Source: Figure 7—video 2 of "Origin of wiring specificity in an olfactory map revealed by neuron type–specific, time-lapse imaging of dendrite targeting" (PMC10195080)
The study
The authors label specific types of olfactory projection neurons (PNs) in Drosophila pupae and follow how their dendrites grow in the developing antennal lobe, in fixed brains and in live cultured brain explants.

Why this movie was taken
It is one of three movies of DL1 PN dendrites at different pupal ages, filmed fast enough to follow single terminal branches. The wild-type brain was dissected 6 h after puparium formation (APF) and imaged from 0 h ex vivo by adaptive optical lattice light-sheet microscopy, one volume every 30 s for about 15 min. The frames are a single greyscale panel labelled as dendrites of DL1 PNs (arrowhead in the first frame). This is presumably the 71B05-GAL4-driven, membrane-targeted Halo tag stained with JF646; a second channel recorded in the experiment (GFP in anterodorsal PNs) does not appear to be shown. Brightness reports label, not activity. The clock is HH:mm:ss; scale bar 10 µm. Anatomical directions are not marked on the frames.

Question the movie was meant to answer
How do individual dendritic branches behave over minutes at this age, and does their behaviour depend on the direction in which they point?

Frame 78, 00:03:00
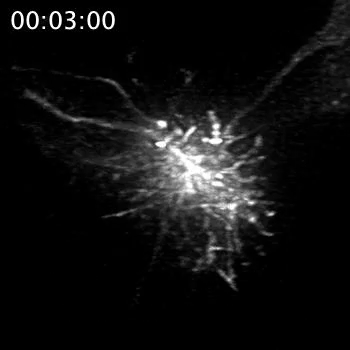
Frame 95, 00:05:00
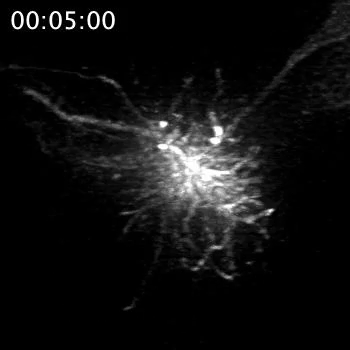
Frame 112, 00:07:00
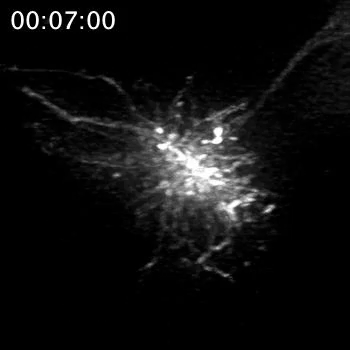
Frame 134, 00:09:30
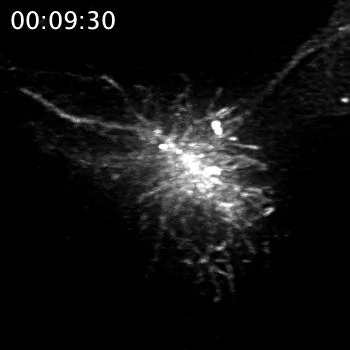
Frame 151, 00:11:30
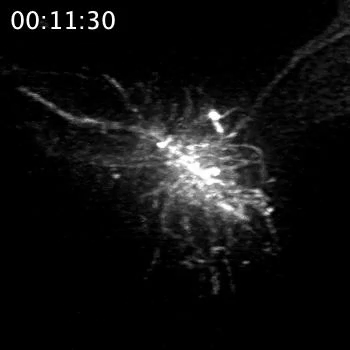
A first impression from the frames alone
A fixed bright spot outlasts its shaft and a later branch grown beneath it. Frames: the spot holds nearly the same position from about 02:30 to 14:30. Its visible shaft is lost by 06:00. A beaded process appears beneath it by 10:30, reaches its longest at 12:00 and is largely gone by 12:30, yet the spot remains. Knowledge: filopodium-like dendritic branches usually vanish wholly when they retract. Inference: this may be an anchored adhesion node from which branches restart, which would make the site rather than the branch the unit that is stabilised. A branch seen end-on, or shed membrane stuck to the tissue, could look similar.

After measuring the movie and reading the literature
A bright dendrite tip that stays put
At the edge of a growing fly dendrite one bright spot holds its place for 12 minutes while thin branches come and go around it, but it is probably the quiet end of an ordinary branch, and the flat movie cannot show whether the later branch really grew from it.

What cannot be tested comes first: this is a flat projection of one brain with one label, so nothing here shows continuity in depth, adhesion, or recovery after bleaching. The case is one spot and one later branch.

Projection neuron dendrites at 6 h after puparium formation are a burst of thin branches that grow and withdraw over minutes. One bright spot at the margin is seen in 25 of 25 volumes from 02:30 to 14:30, drifts about 0.65 um, and is below the paper's movement threshold in 22 of 24 steps. It does not bleach, and the field is steady. A thin process appears beneath it at 10:30, is brightest at 12:00, falls by half at 12:30 and is gone by 13:30. Its upper end lies under the spot in 6 of 6 volumes.

The claim that the spot was left bare is the weak point. The first shaft fades into the crowded margin at about 06:00 but shows again at 08:00-10:00, above the margin's 90th percentile in 5 of 5 volumes. The spot therefore looks like the thick, quiet end of a living branch. The measurements do not all agree: in 16 of 25 volumes neither visible link beats the 95th percentile, and the lower-left link is absent from 11:30 while the spot remains. Two fainter spots without consistent shafts last over 10 minutes nearby, so shed membrane stays possible.

Whether the later process starts at the spot is open. At 11:00-12:00 an arc from the upper left reaches the spot and seems to continue downward, as a crossing branch would. Yet the upper-left link outlasts the process and is not significantly tied to it. The spot's own brightness barely changes as the process comes and goes.

The full sequence appears in 0 of 2 other movies. The 12 h movie has a lasting bright bar with a process below, but on a visible shaft and without withdrawal. My first count of lasting spots missed this very spot; the corrected detector gives 1, 4 and 14 strong tracks at 3, 6 and 12 h, so lasting bright points are ordinary, especially later.

The paper shows side branches on terminal branches at 12 h but describes no fixed spot at 6 h. The nearest known result, with markers and many events, is in fly motor axons, where stable puncta limit retraction and seed filopodia. What is left as new is a single unproven instance in an early dendrite. The original volumes would decide it.

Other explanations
1) Anchored node from which branches restart (about 10%). For: site kept in 25 of 25 volumes; root of the later process lies under the spot in 6 of 6 volumes. Against: shaft still visible to 10:00, so the spot is not bare; spot core brightness barely changes before, during and after the process (204, 229, 221); a single event; no marker. 2) Chance crossing by a branch from the upper left (about 40% for the later process; compatible with the best explanation). For: at 11:00-12:00 an arc runs to the spot and on downward. Against: fixed root; the upper-left link outlasts the process (28 at 13:00, 27 at 14:00), and its strength is not significantly correlated with light below (Spearman 0.54, p 0.07, n 12). 3) Shed membrane or debris (about 20%). For: two fainter margin spots, (246, 263) and (261-268, 250), last over 10 min with no consistent shaft; link weak in most volumes. Against: aligned shaft at 05:00-05:30 and 08:00-10:00. 4) Branch seen end-on for the whole time (about 8%). Against: elongated shape and steady orientation. 5) Display or drift artefact (about 1%): whole-field shift under 2 px, little clipping.

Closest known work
Nearest: PMC5869020 (opened by keyword), Drosophila pupal motor axons: filopodia emerge from BRP puncta; Neuroligin puncta on tips stay many minutes and mark the limit of retraction; filopodia with puncta outlive those without (4.4% of 45 against 55.1% of 49 lost within 10 min). Same: a stable site limits loss and seeds growth. Differs: axons, markers, many events. PMC4728134 (opened by keyword): late R7 axon filopodia with bulbous tips and more inactivity. PMC13246438 (opened by keyword): ligand contact stops retraction of worm PVD dendrites. PMC6750930 (abstract only): membrane left behind by retracting filopodia in macrophages. Left as new: only a single candidate instance in early fly projection neuron dendrites.

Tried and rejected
Drift as the cause of stillness: whole-field shift under 2 px. Saturation: few pixels. First tracker windows were misplaced and followed a neighbouring branch; those spot A values were discarded. First persistence counts (2, 8, 20) failed their positive control because the detector missed this spot; replaced by a check. Link test: positive control passed at 05:00; its null contains real branches, so it is strict but not clean noise. Root test: 6 of 6 volumes under the spot, but a crossing at a fixed place would also pass. Brightness exchange between spot and process: no clear change. Eight literature searches found no report of fixed margin spots in these dendrites.

